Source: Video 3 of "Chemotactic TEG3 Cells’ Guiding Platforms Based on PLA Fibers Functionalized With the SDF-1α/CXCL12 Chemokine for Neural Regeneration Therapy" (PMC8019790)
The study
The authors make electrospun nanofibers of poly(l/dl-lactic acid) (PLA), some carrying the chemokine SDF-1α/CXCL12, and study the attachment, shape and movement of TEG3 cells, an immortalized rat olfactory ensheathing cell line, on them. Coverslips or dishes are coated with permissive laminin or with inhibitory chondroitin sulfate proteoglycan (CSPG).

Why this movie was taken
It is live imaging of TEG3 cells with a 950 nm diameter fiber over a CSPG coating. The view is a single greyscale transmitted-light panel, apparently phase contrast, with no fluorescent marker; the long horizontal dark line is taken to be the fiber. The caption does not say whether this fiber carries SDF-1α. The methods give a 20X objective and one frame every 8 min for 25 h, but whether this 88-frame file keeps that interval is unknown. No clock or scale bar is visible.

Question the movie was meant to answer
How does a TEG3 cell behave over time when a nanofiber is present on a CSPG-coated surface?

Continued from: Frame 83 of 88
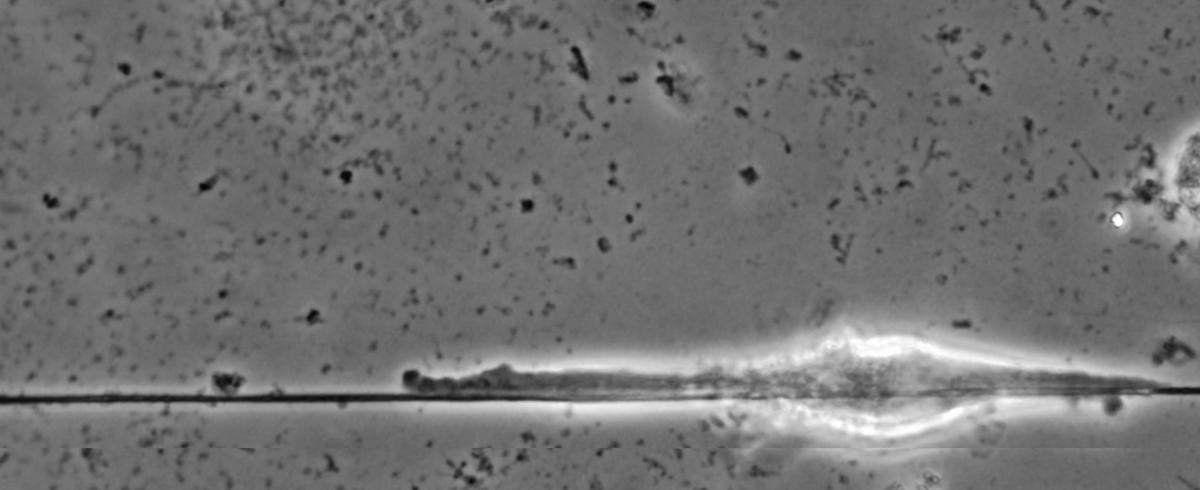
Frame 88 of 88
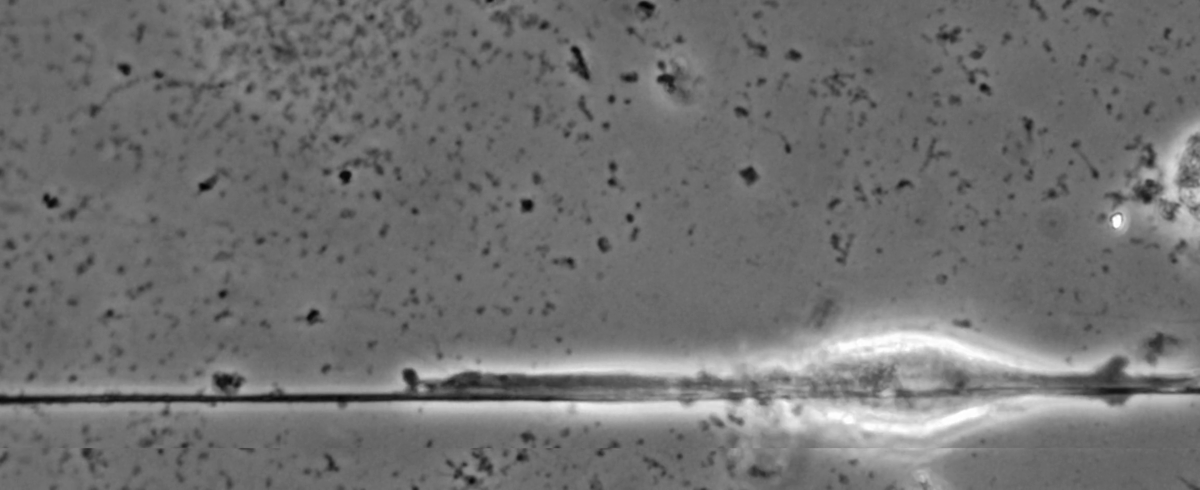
The cell keeps its slight bias toward the shorter process: the body goes on sliding gradually that way, at about the slow pace of the previous interval. A knob at the shorter tip in frame 84 flattens onto the fiber by frame 85, then advances to the edge of view, a bleb-like protrusion probably stabilized by adhesion. The longer process branches and briefly extends by frame 87, then retreats to about its starting position, so it no longer gains ground. With the far end stalled, uneven traction could move the body, with granular cytoplasm trailing behind a pale oval that is probably the nucleus.

As the shorter tip passes a clump on the coating, the clump jerks toward the cell body by frame 85, with thin membrane branches reaching between it and the tip, and later moves partly back. The cell evidently can grip loose material beside the fiber and pull on it.

Side knobs again appear without spreading on CSPG, including a new pair across the fiber by frame 88. The movie ends with a fiber-aligned bipolar cell that has crept steadily in one direction; the drift is slow compared with its lengthening, and the role of SDF-1α remains unresolved.

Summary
A TEG3 cell moves by balancing protrusion, adhesion, actomyosin pulling and release of old adhesions. This cell began with its body on CSPG and two processes on the fiber (frame 1). Its anchors on the coating stretched slowly until frame 9, then let go by frames 10 and 11, and the body settled against the fiber by frame 12. Stored contractile tension probably drove this transfer.

One fiber-bound process then detached by frame 22. The cell rounded up and moved toward its remaining process (frames 22–28). It did not divide; from about frame 28 it respread, growing a new process from its former rear. Both processes then lengthened along the fiber, unevenly, to frame 83. Meanwhile the body kept creeping toward its former front, now the shorter process: fairly quickly to about frame 36, slowly afterwards, with a near standstill in frames 61–72. Side protrusions kept testing the coating without spreading. If the 8 min interval applies, the movie covers about 11.6 h.

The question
The movie answers partly. Given a fiber over CSPG, this cell left the coating (frames 1–12), realigned along the fiber after losing one end (frames 22–39) and became a long bipolar spindle (frames 61–88). Its probes onto CSPG repeatedly withdrew. The behaviour is mainly guided attachment and elongation, with slow one-way drift. From frame 20 to 88 the body moved about one length of its central bulge along the fiber, roughly half of it by frame 28. This is net displacement, but too slow beside the lengthening to count as efficient migration.

The fiber clearly shaped the cell, but one cell without a fiber-free, laminin or SDF-1α comparison cannot show whether adhesion, geometry or chemokine caused this. Nor can it show that CSPG caused the failed probes.

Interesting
First, adhesions failed abruptly after slow loading, on the coating (frames 9–11) and on the fiber (frames 20–22). Even fiber grip may thus be limited by contractility. The recoil is clear; its cause is only probable. Myosin inhibition with blebbistatin, laser cutting and labelled paxillin would test it.

Second, the regrown rear outpaced the former front (frames 28–39), yet the body kept moving toward that front. Fast tip growth therefore did not set the direction of the body. In cultured olfactory ensheathing cells, a front-to-rear difference in active myosin II governs the direction of body movement (PMC5498622), so the old front may have kept its contractile lead. I am confident of the mismatch but unsure of its mechanism. A live myosin II activity sensor, with local myosin inhibition at either end, over many cells, would test it.

Third, process tips alternated between round knobs and flat tapers (frames 50–88), so blebs may help advance where adhesion is limited. I am moderately sure of the alternation, less of the blebs: vacuoles or ruffles could look similar, and other cells coil their protrusion tips around suspended fibers (PMC9982589). Faster three-dimensional imaging of labelled membrane and actin, with Arp2/3 or myosin inhibitors, could separate these.

